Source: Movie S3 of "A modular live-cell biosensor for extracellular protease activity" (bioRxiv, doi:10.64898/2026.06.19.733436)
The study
The authors build a membrane-spanning biosensor for proteases acting outside the cell, based on neuregulin, and test its parts in cultured human cells (HEK293T). It carries mEGFP outside the cell, a cleavage site for TEV protease, a linker, the neuregulin transmembrane segment, and FusionRed (FR) with an added nuclear localisation signal inside. By design, TEV protease cuts off mEGFP; the cell's own γ-secretase can then cut within the membrane and free the FR part.

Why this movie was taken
It is part of optimising the linker between the TEV site and the transmembrane segment. Eight versions are shown: flexible GS linkers of 10, 20, 30 (top row), 40 and 50 amino acids (middle row), and helical linkers of 10, 20 and 30 (bottom row). Each has an overlay (mEGFP cyan, FR magenta), then mEGFP and FR alone in grey. Live spinning-disk confocal imaging; 20 U TEV protease is added at time 0. The printed clock runs from -10 to 98 min, about 2 min per frame. Scale bars 10 µm.

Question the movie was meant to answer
How, if at all, do linker type and length affect the location and intensity of each tag over time after protease addition?

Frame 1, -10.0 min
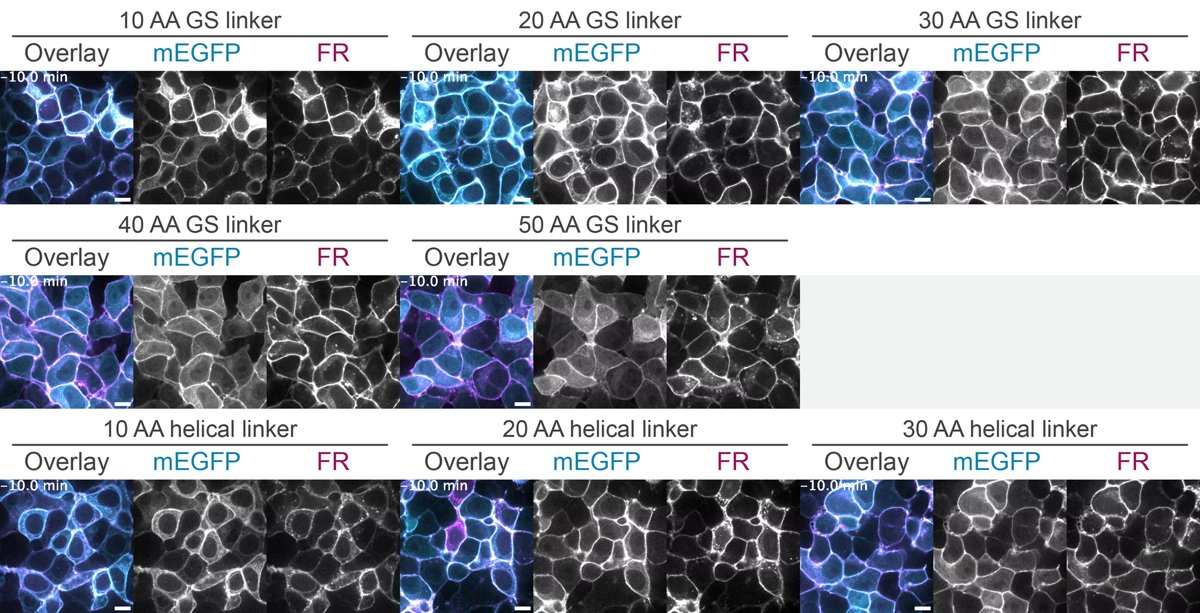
HEK293T cells here carry a two-step relay across the plasma membrane. mEGFP sits outside, tethered through the TEV site and the linker under test to neuregulin's membrane-spanning segment, with NLS-tagged FR on the cytosolic side. By design, TEV protease sheds mEGFP into the medium. The shortened stub can then become a γ-secretase substrate, since that enzyme generally favours proteins with short ectodomains (PMC9549706), and the freed FR can be imported into the nucleus. Linker length and stiffness could affect TEV's access to its site, delivery to the surface, or how well γ-secretase accepts the stub left behind.

Ten minutes before protease, the sensor appears largely intact: in all eight versions both tags outline the cells, and most nuclei are dark in FR, so the membrane is holding the NLS out of the nucleus. Perinuclear rims and reticular mEGFP, clear with the 20 AA GS linker, probably mark sensor still in the ER. FR-rich puncta are probably endosomes or lysosomes, where acidity dims mEGFP more than FR. With the 30–50 AA GS linkers, and also with the 30 AA helical linker, many cells show diffuse internal mEGFP without matching FR, perhaps truncated or mistargeted protein that extracellular TEV could not reach. Expression varies between cells, so each cell's own change will be more informative than brightness between panels.

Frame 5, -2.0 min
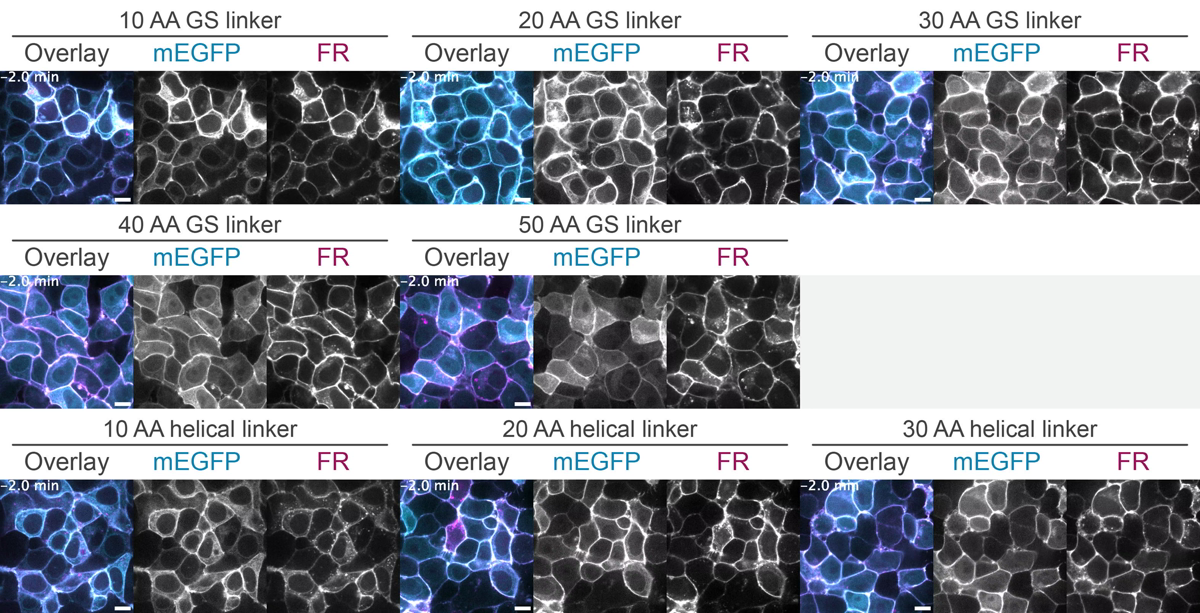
The sensor stays at its resting steady state until just before protease addition. With every linker, mEGFP and FR still trace the same cell borders, and I see no sustained loss of surface mEGFP or gain of nuclear FR. Over these 8 minutes, cleavage by the cells' own proteases is therefore either slow or balanced by delivery of new sensor. The cells only shift their contacts slightly, and the FR-rich puncta change position, as expected of trafficking endosomes or lysosomes.

The diffuse mEGFP in cells with 30–50 AA GS linkers also persists. In several cells it reaches into the nucleus, which favours a soluble cytosolic pool, perhaps a truncated product, over sensor held in the ER. That pool should survive TEV treatment and set a floor under the mEGFP loss. One FR-rich, mEGFP-poor cell with the 20 AA helical linker also looks the same throughout, so its imbalance predates TEV and should not be counted as a response.

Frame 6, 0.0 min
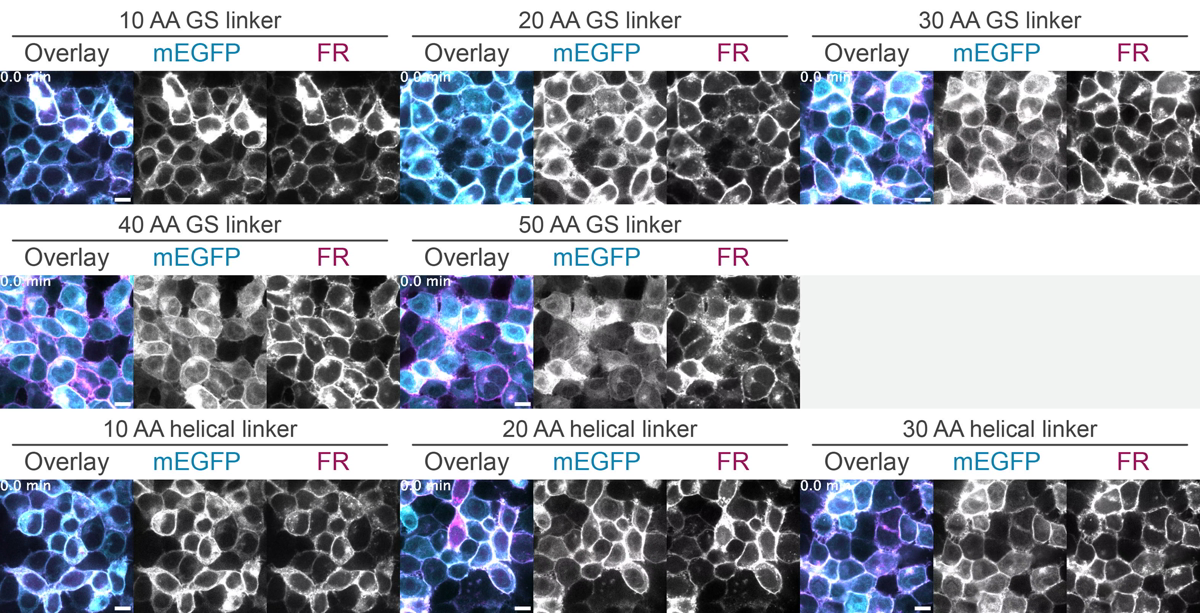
The sensor still looks intact as TEV protease arrives, but the cells react to the addition itself. With all eight linkers, mEGFP and FR remain together at the cell borders, and I see no selective loss of surface mEGFP or filling of nuclei with FR. This is the expected zero point: TEV has had little or no time to cut, and FR release needs a second, γ-secretase step after that.

Cell outlines change abruptly, both tags brighten in every version, gaps between cells widen, and fine protrusions span them, clearest in the 20 and 50 AA GS cells. Cleavage should instead separate the tags. In a companion movie of this study, TEV protease causes the same jump in cells whose sensor has no cleavage site, whereas adding PBS does not, so this response needs no sensor cutting. A brief shrinkage or contraction of the cells is likely, perhaps an osmotic effect of the enzyme's storage buffer, although a change of focus at addition could contribute. The protrusions would then be retraction fibres. Either way, this frame is a poor intensity baseline. Diffuse mEGFP persists in the longer GS linker cells, as before.

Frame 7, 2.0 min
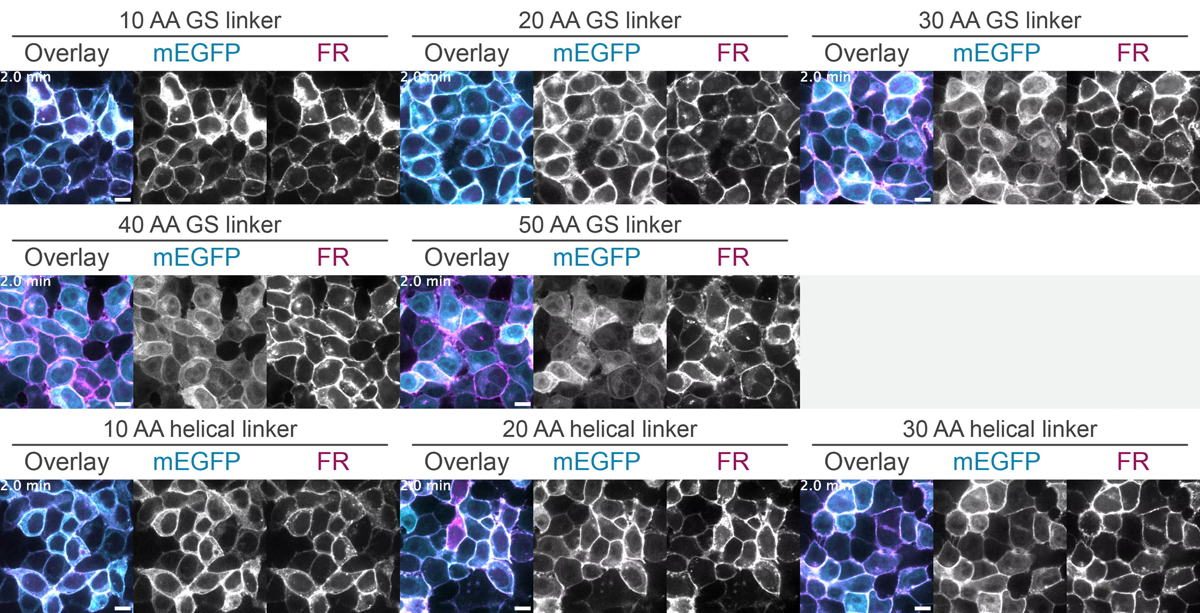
TEV protease has started to cut within about two minutes. With the 30 and 40 AA GS linkers and the 30 AA helical linker, mEGFP at the cell borders has fallen relative to FR by roughly a seventh since before addition, and the borders of many 40 AA GS cells already look FR-dominated; 50 AA GS shows a smaller shift. With the 10 AA linkers the balance of the two tags is essentially unchanged. Site access therefore already seems to differ with linker length.

γ-secretase release is only just hinted at. In a few 20 AA GS nuclei, FR is brighter than at time 0, with the first faint internal spots, while nuclei with most other linkers dim or stay level over the same two minutes. Most nuclei remain dark in FR, as expected if release and import follow shedding.

The cells are also relaxing from the abrupt change at addition: borders sharpen, gaps begin to close, and both tags lose some of their sudden brightness, including the diffuse interior mEGFP of the 50 AA GS cells, which external TEV could not reach. Recovery spread over minutes fits transient shrinkage better than a simple jump in focus. Because cells are still recovering and cutting has begun, the last frame before addition is the safer baseline.

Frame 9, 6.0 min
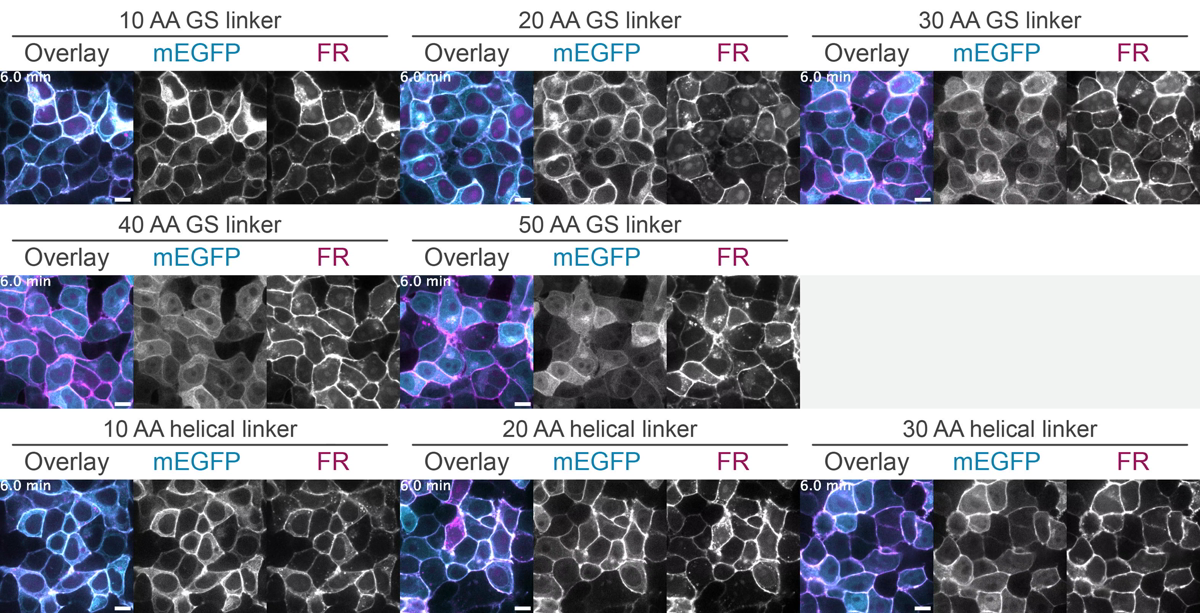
Both steps of the relay are now plain. TEV is shedding mEGFP: mEGFP at the cell borders dims progressively, most clearly with the 20–40 AA GS linkers and also with the 30 AA helical linker. With 30 and 40 AA GS and 30 AA helical, FR lags behind at the borders, which become FR-dominated. The membrane there keeps many cut stubs, or stubs not yet processed. With 20 AA GS, border FR falls along with mEGFP.

FR also fills nuclei, clearly with the 20 and 30 AA GS linkers, where bright spots appear inside many nuclei, and more faintly in some 10 AA GS cells. By design, this means γ-secretase is already freeing FR and its NLS is carrying it inward, only minutes behind shedding. Nuclear FR is weaker or unclear in the longer GS and helical versions, but it is too early to rank linkers, especially with unequal expression.

Reticular and perinuclear mEGFP with the 20 and 30 AA GS linkers, and diffuse mEGFP with 40–50 AA, persist, as expected for pools TEV cannot reach. Some interior dimming probably reflects continued recovery of cell shape after the addition, lost out-of-focus surface signal or bleaching.

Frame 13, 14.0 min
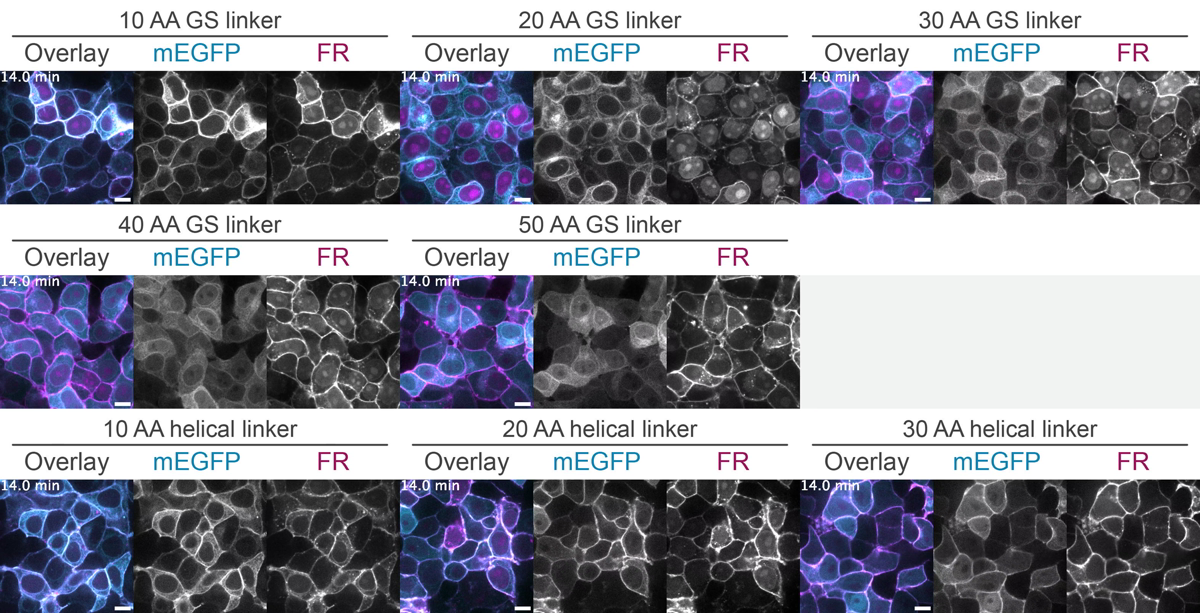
The linkers now begin to separate the two steps of the relay. With the 20 AA GS linker, γ-secretase appears to keep pace with TEV: nuclear FR rises steadily across many cells while FR at their borders fades, so cut stubs do not pile up. FR is brightest in spots inside these nuclei, probably nucleoli, where basic NLS-tagged proteins often bind RNA. The 30 AA GS nuclei gain FR just as early, up about threefold from before addition, and border FR has roughly halved, although more stays at the membrane than with 20 AA.

The 40 and 50 AA GS cells have lost most border mEGFP yet keep strong FR outlines. Several 40 AA GS nuclei show a modest FR gain with nucleolar spots; 50 AA nuclei show little. Their main bottleneck is therefore after shedding, plausibly because the linker left on the stub makes it too long for γ-secretase. The 30 AA helical cells look similarly stalled.

The 20 AA helical cells are intermediate: border mEGFP is dimming and a few bright nuclei begin to gain FR, but both lag behind the 20 AA GS cells. The 10 AA GS and helical cells retain most border mEGFP, suggesting slower TEV access, although some 10 AA GS nuclei gain FR.

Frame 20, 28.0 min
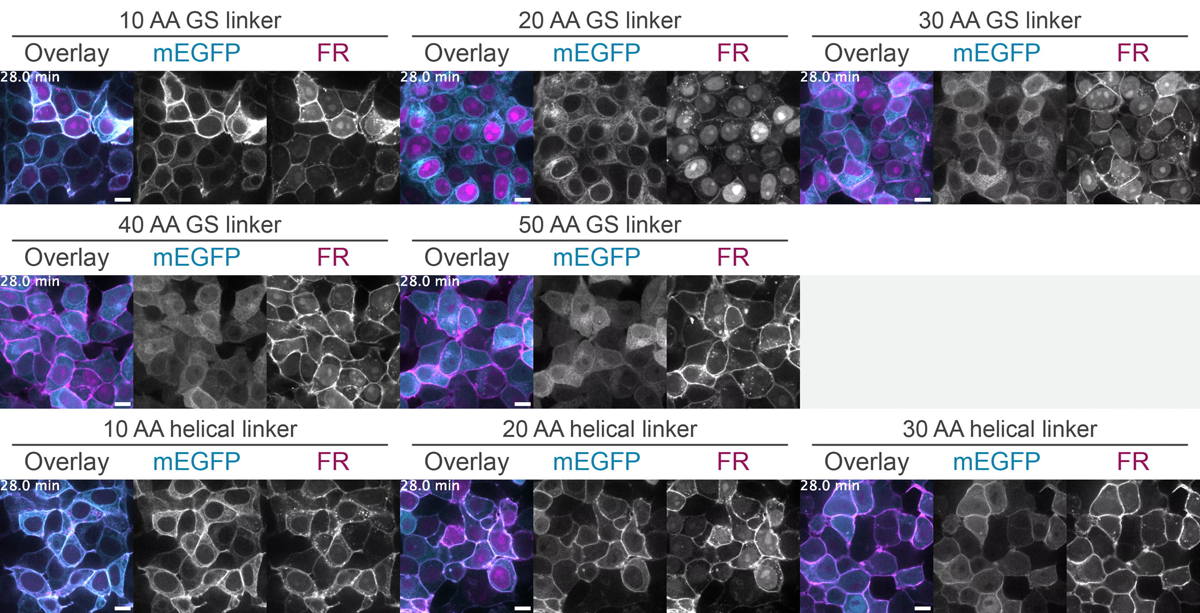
The 20 AA GS sensor is now moving most of its surface FR into nuclei: nuclear FR keeps rising, about half as much again since 14 min, while the border FR fades almost completely. Release and import therefore still outpace delivery of new stubs. These cells keep reticular and perinuclear mEGFP, consistent with an ER pool out of TEV's reach. The 30 AA GS nuclei, which started equally early, are already levelling off while some FR stays at their borders, so a part of this stub pool is processed less readily or is being replaced.

The 40 and 50 AA GS and 30 AA helical cells stay largely stalled after shedding, with strong FR outlines; some 40 AA GS nuclei hold the modest FR gained earlier, and the others are mostly dark or faint. Since 30 AA GS releases FR while 30 AA helical barely does, length alone is not decisive; a rigid helix may be harder to fit past nicastrin, the γ-secretase subunit thought to exclude bulky ectodomains.

The 20 AA helical cells keep losing border mEGFP, so TEV access there is slow rather than blocked, and FR now rises clearly in several nuclei. The 10 AA GS and helical borders keep most of their mEGFP, so cleavage itself probably still limits these sensors, despite continuing nuclear FR gain in bright 10 AA GS cells.

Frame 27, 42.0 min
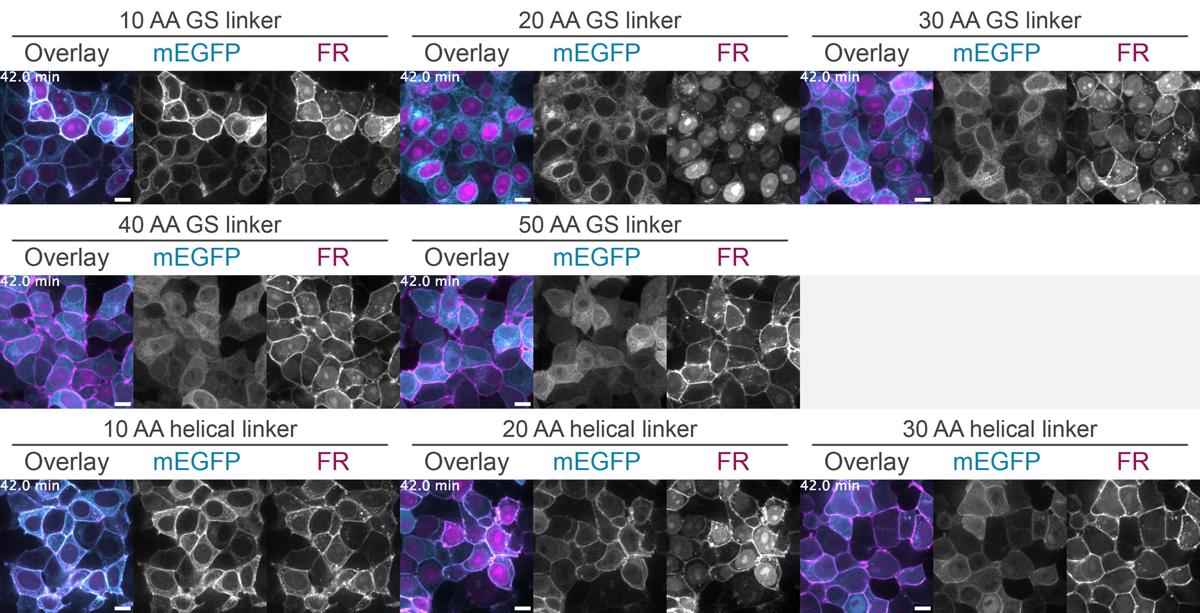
The 20 AA helical sensor is now running the relay strongly, later than its flexible counterpart: over these 14 minutes border mEGFP keeps dimming and FR fills the nuclei of several bright cells further, though their FR outlines stay strong. γ-secretase therefore accepts this helical stub, so stiffness alone does not block release. Slow TEV cutting probably delays the supply of stubs, and processing is incomplete.

The 20 AA GS cells look close to a plateau, with FR mainly nuclear, little left at the borders and only modest change in most nuclei. Their surface pool is probably largely spent, leaving new delivery and FR turnover to set the level. The 30 AA GS cells still hold FR in both places.

The 30 AA helical cells keep FR on their borders, but FR is now creeping into a few brighter nuclei, so this stub is processed slowly rather than refused. The 40 AA GS nuclei hold their modest FR without clear further gain, and the 50 AA GS nuclei remain faint, with FR on borders and in puncta, perhaps partly endocytosed stubs. The 10 AA helical cells keep both tags at the surface, while bright 10 AA GS cells retain much mEGFP despite nuclear FR, so cleavage still appears limiting there.

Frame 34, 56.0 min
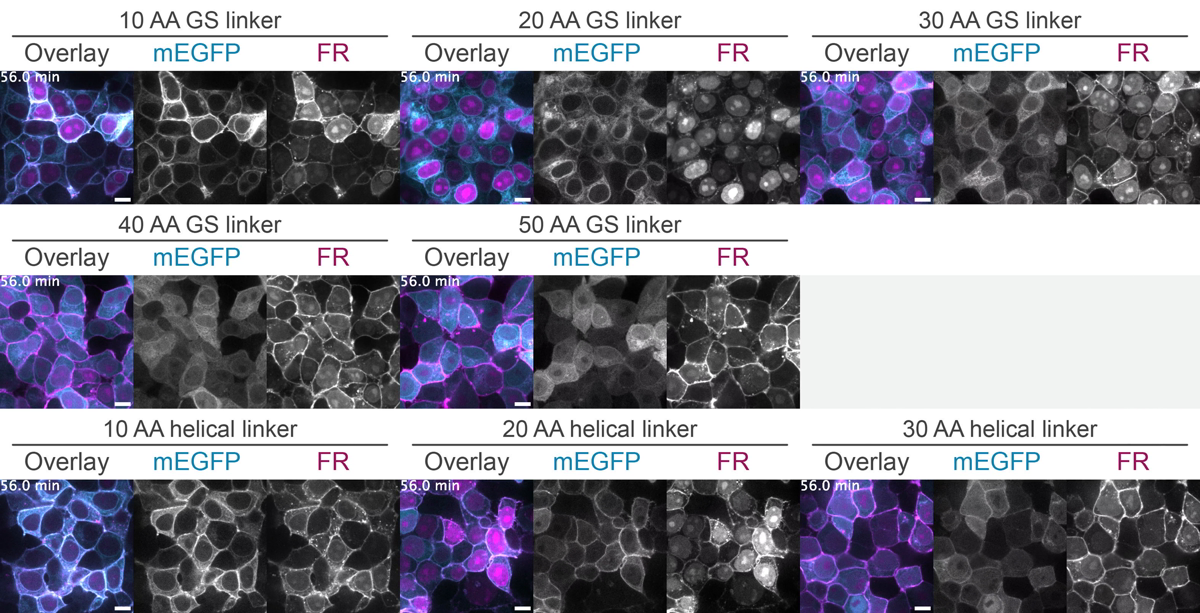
The slower relays advance while the fast ones hold. In 20 AA helical cells, FR keeps accumulating in the nuclei of bright cells and becomes clearer in several dimmer neighbours, so the late response is not confined to the strongest expressers. Their borders still carry FR and some mEGFP, so both cutting and release remain incomplete.

The 30 AA helical cells now join them in slow motion: nuclear FR, with probable nucleolar spots, rises in several cells that lost their border mEGFP long before. Shedding and release are clearly separated in time here, which points to slow γ-secretase processing of this stub. The 20 and 30 AA GS cells change little, with FR-positive nuclei in both and some FR left on the 30 AA GS borders.

The 40 and 50 AA GS cells keep strong FR outlines long after losing border mEGFP, so these stubs are either long-lived or replenished by delivery and cutting; 40 AA GS nuclei hold their modest FR. The 10 AA helical cells still hold both tags at the surface. In 10 AA GS cells, borders stay mEGFP-rich while nuclear FR creeps up, as expected if TEV cuts rarely but γ-secretase promptly processes each short stub.

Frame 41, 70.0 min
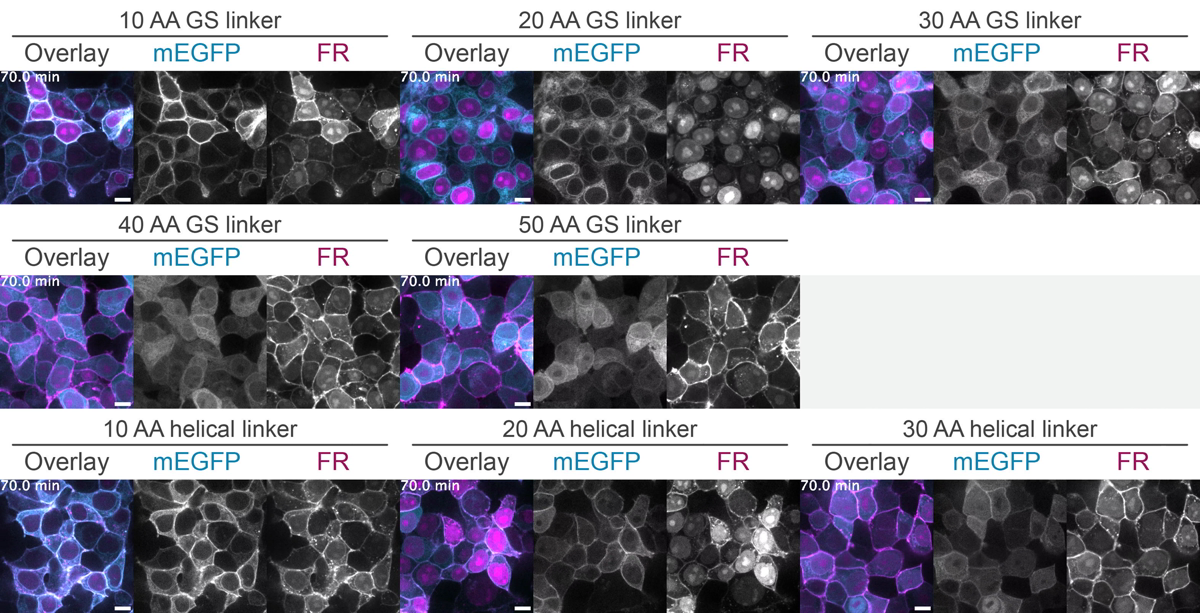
The flexible-linker relays are now mostly near steady state, with slow progress in the helical versions. With 20 AA helical, γ-secretase is probably still working through a stub pool that slow TEV cutting keeps feeding: several dimmer nuclei stand out slightly more in FR, while the brightest are near the top of the display range, so further gain there is hard to judge, and borders keep FR and some mEGFP. One cell there has been rich in FR puncta and poor in mEGFP since before TEV. Its puncta still crowd the cytoplasm, probably endolysosomal FR, but its nucleus is now also filled with FR, far brighter than before addition, so it too has released FR.

The 30 AA helical nuclei also gain a little more FR in several cells, beside persistent FR borders. In 30 AA GS cells, nuclei stay FR-positive and some border FR remains. A very bright FR cell at the edge of that group moved into view, so it is not a response.

The 20 AA GS nuclei roughly hold their level, so new release and import probably almost offset FR loss. The 40 and 50 AA GS stubs remain largely at the membrane; modest FR in some 40 AA GS nuclei means release is partial rather than absent. The 10 AA versions barely change: even 70 minutes of TEV leaves their borders mEGFP-rich, consistent with a poorly accessible cleavage site close to the membrane.

